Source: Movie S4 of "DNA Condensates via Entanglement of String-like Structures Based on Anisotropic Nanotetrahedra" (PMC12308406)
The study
The authors build condensates from synthetic, tetrahedron-shaped DNA nanostructures (Tetra-motifs) joined by short DNA linkers, and compare their physical properties under different linking conditions. There are no cells.

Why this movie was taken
It is one of a set comparing condensates in an open microfluidic channel with hydrodynamic traps designed for 10 µm particles. If S4, the sample is Tetra-motif plus L-linker (long sticky ends), not ligated and without S-linker (short sticky ends); S5 would be the ligated version. A diluted drop enters by spontaneous capillary flow, typically about 5 mm/s. The greyscale signal is fluorescence under a 473 nm laser (spinning-disk confocal, EMCCD camera), presumably from FAM-labelled DNA, so brighter means more labelled DNA. Single view; no clock is printed and the frame interval is not given. The white bar is unlabelled; the matching figure uses 50 µm, but this is not confirmed for the movie.

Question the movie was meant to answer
How do condensate particles of this type behave when the flow carries them to the narrow section of a trap?

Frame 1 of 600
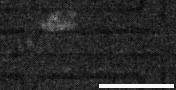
The particles here are DNA condensates, networks of rigid, tetrahedron-shaped Tetra-motifs probably joined only by L-linkers, whose long sticky ends hold by base pairing. Such bonds can break and re-form, so the material's mechanics depend on their lifetime. A network that rearranges slowly should act as a soft, elastic solid on short timescales, while faster bond exchange would let it flow like a liquid; ligation, which seals the strand nicks covalently, should remove much of that freedom. Capillary flow supplies the force: liquid passing through a trap drags a particle into its narrow section, where it must lodge, deform, break up or slip through. The outcome therefore tests stiffness and cohesion together.

In this frame FAM-labelled DNA, presumably, is already concentrated in one irregular, uneven patch, roughly 23 by 13 µm if the bar is 50 µm, larger than the 10 µm particle the trap was built for. Its lumpy outline suggests a deformed condensate or a cluster of several rather than a relaxed droplet, although motion blur or defocus could also spread the signal. A much fainter spot nearby may be a small fragment or an out-of-focus particle. The dark bands are possibly channel or trap edges. A single frame cannot show whether the patch is held or passing.

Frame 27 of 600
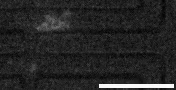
The large condensate is neither fixed nor shooting through: it creeps toward a break in the channel wall, probably the trap's narrow section, advancing only about 3 µm if the bar is 50 µm. Its lumpy body and side lobe persist, so motion blur is an unlikely cause of the irregular outline. That persistence suggests a cohesive network whose L-linker bonds do not let it round up over this interval, though without a frame interval no relaxation time follows. The end facing the opening now looks more tapered, possibly the first sign of stretching, but rotation or a focus change could do this.

The faint spot is a separate small particle that starts inside this same passage, leaves by its far end and crosses the next channel, travelling roughly 17 µm. It moves about 0.9 µm per frame in the narrowing passage and about half that beyond it, as flow through a constriction should make it do. Liquid is therefore already running through the gap the large condensate is approaching. The condensate's lag probably reflects slower local flow or friction against the wall it lies along; its own resistance to entering the gap is not yet tested.

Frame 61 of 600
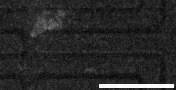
The condensate has begun entering the gap, tip first, while its bulk remains in the channel. Its leading end advances about 5 µm (if the bar is 50 µm) and turns around the wall's corner into the opening, gradually rather than in a jump. The rear lobe follows by about 3-4 µm, so overall length barely grows: the body mainly translates and pivots, without clear stretching. Its flat underside becomes notched beside the corner and the tip narrows into a short protrusion, suggesting local bending. The network is probably compliant enough to yield there yet cohesive enough to pull the rest along; intact L-linker bonds could allow this elastically, or bond exchange could contribute. The frames cannot separate these, and out-of-plane rotation remains possible.

The small particle crosses the next channel and descends into the opening below, so flow runs straight from gap to gap. No fragment visibly leaves the large condensate.

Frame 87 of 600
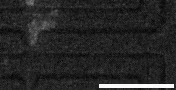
The condensate is now bending around the wall's corner and feeding into the gap, turning from a tapered lump into a hooked body with one arm in the opening and one still in the channel. Its tip moves steadily about 5 µm deeper (if the bar is 50 µm), and the rear lobe follows by about as much, so the end-to-end distance stays near 30 µm. The inserted arm thickens as well as lengthens, so more of the network is entering rather than a thin thread being drawn out. Front and rear keep pace, so the body is probably yielding by bending at the corner more than by stretching along its length.

The once-filled upper side now looks thinner, and the rear lobe seems joined only by a faint bridge; this may be network redistribution or local strain, though defocus could also explain it. No break is clear. Whether L-linker bonds are rearranging or merely deforming remains open until the body is unloaded. A second bright particle has arrived upstream, near the opening above.

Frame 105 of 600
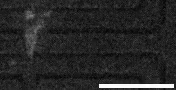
The condensate is now squeezing through the gap as a wedge, with most of its labelled DNA inside the passage and only a thin tail left around the corner. Its tip advances about 8 µm (if the bar is 50 µm), mostly in the second half, and reaches the next channel. The arm left behind shortens and thins as material feeds in. Tip-to-lobe distance grows, but the hooked body straightens too, so lengthwise stretch is probably modest. The network yields without blocking the passage, as expected of soft, cohesive material; whether L-linker bonds stretch elastically or exchange is still unresolved.

The late speed-up could mean the bulk has cleared the corner. However, the second particle also quickens as it passes through the opening above, so stronger local flow may contribute. The rear lobe follows the tail across a dim gap; a faint tether or separate particle could explain this, so tearing is not established.

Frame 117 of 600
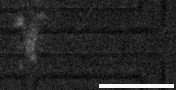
The condensate has drawn its trailing arm off the corner and now fills the passage as a nearly straight column, so the hook imposed by the wall is coming undone. Its tip advances about 4 µm (if the bar is 50 µm), slower per frame than before, while its rear end moves about 5 µm and swings into line. The greatest extent of the main body stays near 26-27 µm, so the change is unbending without measurable recoil: any lengthwise stretch stored during entry was small, or is still held by the passage walls. The pointed front becomes blunter, which elastic recovery of the L-linker network, redistribution of material or simple turning could produce.

The rear lobe moves only about 3 µm, so its gap from the body widens. This weakens the idea of a load-bearing tether, although whether it tore off or was always separate is unclear.

The second particle moves away along the channel instead of following. The condensate in the passage may be diverting flow into a bypass, which could also explain the slower tip.

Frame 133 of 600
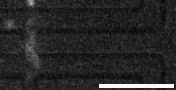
The condensate is now feeding out of the passage and bending again, this time around the exit corner, so its network conforms to successive parts of the flow path. Its leading end advances about 4-5 µm (if the bar is 50 µm) and swings sideways into the next channel, and the rear end follows by about 5 µm. The straight column becomes kinked while its extent stays near 26 µm. The body therefore bends readily but shows no measurable stretch as it leaves the narrowest part, which suggests low bending stiffness in a network that keeps its length; whether L-linker bonds deform elastically or exchange remains open.

The rear lobe reverses its earlier lag, moving about 9 µm around the entrance corner and closing on the body; a faint strand now seems to join them. That reopens the possibility of a tether, but a separate particle drawn into the same gap would look similar. The second particle continues away along the channel, consistent with bypass flow. A small particle enters the opening below, and a new bright one arrives at the opening above.

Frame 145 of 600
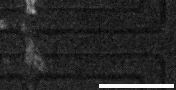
The condensate is spreading as it leaves the passage: its rear is drawn in by about 4-5 µm (if the bar is 50 µm) while the tip advances about 3-4 µm, so the body shortens slightly and material collects at the exit. The front broadens to about 12 µm and develops two lobes, one angled along the next channel and one pointing toward the opening below, with a faint cleft by the end. Diverging flow at this junction is probably pulling the network two ways. Release from the walls could add elastic recoil, and unfolding of a bent body could look similar. The lobes stay joined, so this is not fragmentation.

The rear lobe now drifts sideways away from the passage, in the same direction as the departing second particle, and the faint strand is no longer visible. If the two were tethered, the link carried too little load to draw the lobe in, though a strand too thin to see is not excluded.

In the opening above, the new arrival proves to be a larger, brighter condensate, pushing about 5 µm inward and nearly filling the gap.

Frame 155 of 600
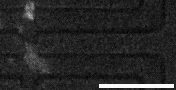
The condensate is turning into the next channel as one wedge rather than dividing at the junction. Its leading tip moves about 4 µm (if the bar is 50 µm) and its rear about 3-4 µm, while the cleft between the front lobes fills in. This favours a folded body unfolding or its lobes being pressed together; fusion by L-linker exchange is possible but not shown. The lobe aimed at the opening below does not extend, weakening the two-way-pull idea. A faint particle drifts about 2-3 µm along this channel in the same direction, so flow probably steers the turn.

The condensate's tail sharpens and tilts toward the rear lobe, which elongates in line with it and barely moves while the second particle leaves view. A thin strand could still join lobe and tail, although diverging flow could align both.

The brighter condensate above extends about 4 µm out of its opening, broadening to one side without clogging.

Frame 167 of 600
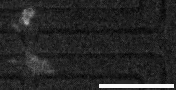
The condensate is clearing the passage and gathering in the next channel. Its tail withdraws about 4-5 µm (if the bar is 50 µm) while the tip advances about 3 µm, so the body turns to lie more along the channel, with its extent falling by at most about a tenth. This is mainly rotation at the exit; a small elastic recovery of the L-linker network would also fit, but the change is close to the spread between neighbouring frames. It remains a patchy wedge rather than rounding up, so liquid-like relaxation, if present, is slow over this interval.

The rear lobe drifts about 2-3 µm away from the passage, and its gap from the tail roughly doubles with no strand visible. The lobe does not follow, so a load-bearing tether is now unlikely.

The brighter condensate comes about 4 µm further out of its opening, keeping a similar length. Its waist becomes less distinct, perhaps through shape recovery or rotation, and it does not fragment.

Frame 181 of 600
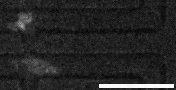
The first condensate has left the passage and is being laid out along the next channel. Its tail swings out of the gap and back along the wall by about 8 µm (if the bar is 50 µm), while the opposite tip advances only about 2-3 µm. Its extent stays near 25-26 µm, so the body is pivoting as a coherent piece rather than being visibly drawn out. Flow dividing at the exit probably turns it, carrying the two ends to opposite sides. The L-linker network remains one irregular body, with no clear break or rounding. The faint small particle already drifting along this channel comes to within a few micrometres of the tail.

The brighter condensate moves about 3-4 µm toward the emptied passage, bright knob first. Its waist sharpens again, so the earlier smoothing was temporary or a matter of viewing angle. It closes on the stray lobe, which drifts only about 2 µm sideways, and the two now touch or overlap in projection. Sticky ends could bind them, but fusion is not shown.

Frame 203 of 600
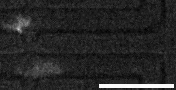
The brighter condensate is being drawn two ways at the passage mouth, with its knob pointing into the gap and a faint arm trailing away along the channel. The knob descends about 2-3 µm (if the bar is 50 µm), mostly early, then nearly stops at the wall line beside the entrance corner, while the bulk follows by a similar amount. Corner contact or flow splitting between gap and channel could explain the stall; it has not been shown to be trapped.

The arm is the former stray lobe. Its far end shifts about 3 µm outward yet it stays joined to the knob in projection, making overlap alone less likely. Sticky-end adhesion under tension is plausible, but mixing is not shown.

The first condensate slows sharply, its front advancing only about 1-2 µm as it aligns with the channel and its tail dips toward the opening below. The faint small particle behind it closes on the tail until the two nearly touch. The body stays elongated without rounding up, so any liquid-like relaxation remains slow. Its dimmer appearance may be defocus or bleaching rather than lost DNA.

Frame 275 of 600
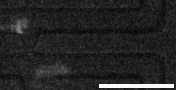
The brighter condensate now behaves as if it were held at the passage mouth. Its knob stays beside the entrance corner, sinking only about 1 µm further (if the bar is 50 µm), while its bulk draws in by about 1 µm and becomes slightly more compact. The arm still trails along the channel, faint and patchy. This long stall makes passing contact less likely: the body is probably draped over the corner, with flow along the channel opposing flow through the gap. Adhesion to the wall is an alternative.

The first condensate keeps creeping along its channel, its front advancing about 5-6 µm. Early on, its tail and the small particle that had closed on it are drawn together into the opening below; signal there peaks at about a sixth of the body's own, then falls as the body moves on, leaving only a faint extension. Local cross-flow probably pulled the tail in while network cohesion drew it back, although the small particle or a fragment may have gone through. The body keeps its elongated shape without rounding up. L-linker exchange, if active, has therefore not visibly relaxed it, but continuing flow could also keep it elongated. Both condensates fade by about 15% together, which points to bleaching more than loss of DNA from either one.

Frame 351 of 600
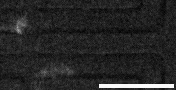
Both condensates are now nearly stationary, and neither rounds up. The brighter one stays draped at the passage mouth, its knob beside the entrance corner and its arm still faintly visible along the channel. Its knob tip shifts by less than 1 µm (if the bar is 50 µm), and its bulk widens and narrows without a lasting trend. The first condensate goes on creeping for about half the interval, its front gaining about 3 µm in all and its centre about 2 µm, then it too comes to rest. Its tail remains beside the opening below, where the faint signal extending inward dies away.

The shared rest suggests that flow has weakened, perhaps as capillary driving declines, although each body could instead be held at a corner by opposing flows or adhesion. No clear moving particle is available to test this. If the load has fallen, the persistent irregular shapes strengthen the case for a solid-like L-linker network with slow bond exchange; if flow continues, drag could still maintain them. Both again dim in step, by about 12%, as bleaching would make them do. Neither body clearly fragments or is pulled through.

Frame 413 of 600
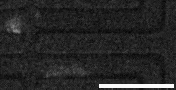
The brighter condensate is slipping past the passage mouth instead of passing through it. Its bulk swings about 4-5 µm along the channel (if the bar is 50 µm), away from the gap, while its knob shifts only about 1-2 µm and turns from pointing into the gap to lying beside the entrance corner. The knob probably acts as a pivot, held by corner contact or adhesion, while bypass flow pulls the softer bulk around it. The arm is no longer distinct; it may have folded into the broadening body, left view or defocused.

The first condensate resumes its advance and gathers pace, its front gaining about 8 µm and its tail about 6 µm, so it lengthens modestly and clears the opening below. Its creep had only paused. Opposite motion in neighbouring channels fits a serpentine bypass whose flow is picking up again. With drag still acting, the unrounded shapes show cohesion but cannot establish slow L-linker exchange. A faint small particle enters through the opening above early in the interval, then lingers for some 40 frames beside that opening's corner, either slowed at the wall or in weak local flow.

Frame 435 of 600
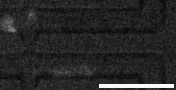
The brighter condensate has lost its hold at the entrance corner and is now carried away along the channel without entering the gap. At first its knob stays put while the bulk edges outward. Then both slide together, with the knob covering about 3 µm and the bulk about 4 µm (if the bar is 50 µm). This delayed release supports corner contact or weak adhesion that bypass flow eventually overcame. The knob stays joined to the bulk with no clear break, so the network's cohesion outlasted its grip on the wall.

The faint small particle seen before drifts toward the passage mouth and fades there, possibly drawn in or defocused. A different particle then enters through the opening above, covering about 8 µm in its first four frames, so cross-flow is brisk again.

The first condensate advances about 4 µm at both ends, moving as a unit without further lengthening. It does not visibly shorten or round up away from the openings, consistent with slow L-linker exchange, though continuing drag remains an alternative.

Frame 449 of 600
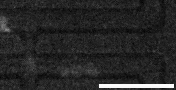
The mouth of the passage is free again, and a smaller condensate shoots through it. This is the particle that had just entered from the opening above. It travels about 30 µm (if the bar is 50 µm), speeding up from roughly 1.7 to 2.8 µm per frame as it enters the gap. Flow therefore runs strongly through the passage, and the first condensate left no blockage. It also runs faster than before: the small particle present at the start of the movie crossed the same gap at only about 0.9 µm per frame. The first condensate's tip managed roughly 0.3 µm per frame, so part of its slowness was weaker flow, and size and wall contact probably account for the rest. The small body is drawn into a streak in the gap and looks broader beyond it, as reversible stretching would produce, but motion blur could mimic this.

The brighter condensate slides about 4 µm further along the channel, knob still attached. Its apparent narrowing reflects its exit from view, not compaction. The first condensate advances a similar distance in the opposite direction without rounding up. Its persistent elongation remains compatible with slow L-linker exchange or continued drag.

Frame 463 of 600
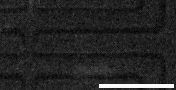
The brighter condensate completes its bypass of the passage: the body leaves view first, then the knob, which travels about 7 µm (if the bar is 50 µm) along the wall and stays attached as far as can be followed. Cohesion thus survives release from the corner, though any later break or relaxation would be out of sight.

The first condensate advances about 8 µm the opposite way, holding its length near 25 µm. Both bodies move at nearly twice their previous pace, probably because bypass flow strengthened or wall friction fell. Persistent elongation still cannot separate slow L-linker exchange from continued drag. Its further fading could be defocus or bleaching, so lost DNA cannot be inferred.

The small condensate drops into the opening below and disappears within a few frames, instead of turning along the channel as the first one did. Size and wall contact therefore probably influence which branch a condensate takes, not only how fast it passes. A faint streak at the opening above may be another arrival.

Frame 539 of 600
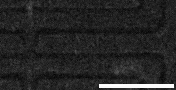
The first condensate reaches the bend at the end of its channel, nearly stops, and starts to turn. It keeps up its pace at first, its front gaining about 16 µm (if the bar is 50 µm) in the first third of the interval, then slows about tenfold beside the wall end where the channel turns. The rear closes up by several micrometres, so the body briefly shortens by about 15% and spreads further across the channel. By the end its front dips around the wall end, and measured along this curve the body has regained most of its length. The shortening may be compression at a slower turn, elastic recovery under weaker drag, or partly an effect of bending, so it is not clear relaxation of the L-linker network. The body stays patchy and unrounded.

A series of small particles streams through the passage meanwhile. An early one crosses at about 4 µm per frame, later ones at about 2.5 and then 1 µm per frame or less. Flow through the gap therefore slackens over the same frames in which the condensate slows, so its near-stop probably reflects weaker driving as well as contact at the bend, although the particles differ in size and depth. A brighter body has now appeared in the opening above.

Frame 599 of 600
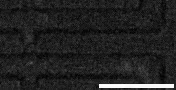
The first condensate folds further around the wall end, as it did earlier at the trap corner. Its front reaches down into the turn while its rear advances only about 4-5 µm (if the bar is 50 µm), making the patch a faint arch. Measured along the arch its length shows no lasting loss, so slow turning describes its behaviour here better than compression. The arch ends as two patches across a dim gap; bending strain could thin the network there, but the signal is too weak to show a break.

The body that had appeared in the opening above crosses its channel slowly, growing fainter and more diffuse, either out of focus or a loose cluster. In the second half its centre moves about 13 µm, ending just inside the passage. A small spot shows ahead of it in the gap and then leaves the exit, perhaps a shed fragment or a separate particle. Cross-flow therefore persists, but well below the speeds seen when small bodies shot through.

In this movie, larger condensates bend, stall and pass through or slip past the trap, without lasting capture. That indicates compliant, cohesive material, but continuing drag leaves L-linker elasticity and bond exchange unseparated.

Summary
The particles are condensates of FAM-labelled (presumably) Tetra-motif DNA, probably joined only by reversible L-linker pairing. Liquid flow drags them through a serpentine channel whose neighbouring lanes are connected by narrow, tapering gaps. No clock is shown, so times are frame numbers, and sizes assume a 50 µm bar.

A large, irregular condensate (about 23 by 13 µm) crept to a gap, entered tip first by frame 61, hooked around its corner (87) and filled it as a column (117). It emerged as a wedge (145-167) and had left the gap by 181. From about 105 to 181 its extent stayed near 23-28 µm, so it yielded mainly by bending. It then crept along the next channel, paused (about 311-351), sped up, slowed near the bend (from about 490) and folded into the turn by 599.

A second, brighter condensate touched or overlapped a stray lobe near the gap mouth (181), stalled there (203-351), swung away (413) and left along the bypass by 463. Smaller bodies crossed the gap quickly, at the start and around 440-500. Neither large body visibly rounded up into a droplet. Both faded in step between about 206 and 350, which suggests bleaching more than loss of DNA.

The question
The movie answers this partly. The large condensates were not lastingly captured. The first deformed and squeezed through the gap (61-181), showing compliant, cohesive material. The second stalled at the mouth, then slipped past along the bypass (203-463). A smaller condensate passed within a few frames (around 443-447).

The driving flow was not steady. Small particles crossed the passage at about 0.9 µm per frame at the start, 3-4 µm per frame around 445-475 and 1 µm per frame or less by about 510-530. The first condensate sped up and slowed over the same later frames. Passage times therefore reflect flow as well as size and stiffness.

Brief blockage of flow by the first body is plausible: the second particle moved along the bypass while the gap was filled (117-133). However, the brighter condensate also took the bypass later, with the gap open, so blockage is not required. Shedding of fragments cannot be excluded. With no frame interval, few particles, faint signal and continuing drag, the movie cannot separate elastic stretching from L-linker exchange. It also lacks the sister condition, so it cannot show the effect of ligation. Other movies of the set, with conditions not labelled here, show bodies that stay lodged in such gaps or are drawn apart at one, so other outcomes are possible in this kind of device.

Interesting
1. The brighter condensate hung at the corner by its knob while its bulk swung, then released (203-435). Its bright knob may be a denser, stiffer region, or the wall contact may be adhesive. Release came as flow was picking up, so weak flow may also have prolonged the stall. Confidence is moderate for pinning, low for the cause. Test with passivated walls, and with FRAP or indentation of bright and dim regions.

2. The stray lobe met the brighter condensate and seemed to stay attached as a trailing arm (181-351). Exposed sticky ends may let separate condensates bind without merging. In Y-motif DNA droplets at their transition temperature, longer sticky ends slow coalescence (PMC10044877), which would fit contact without merging. Confidence is low, because projection could mimic attachment. Test with two dye-labelled populations, confocal stacks and blocking oligonucleotides.

3. The first condensate kept an elongated shape for hundreds of frames, even when it nearly stopped (311-351). It shortened by about 15% near the bend (by about 511), then regained most of its length along the curve of the turn (539). A solid-like network with slow bond exchange, or residual drag, may hold the shape. Confidence is moderate for the persistence, low for the mechanism. Test by stopping flow, timing recovery in three dimensions, and varying temperature or linker length.

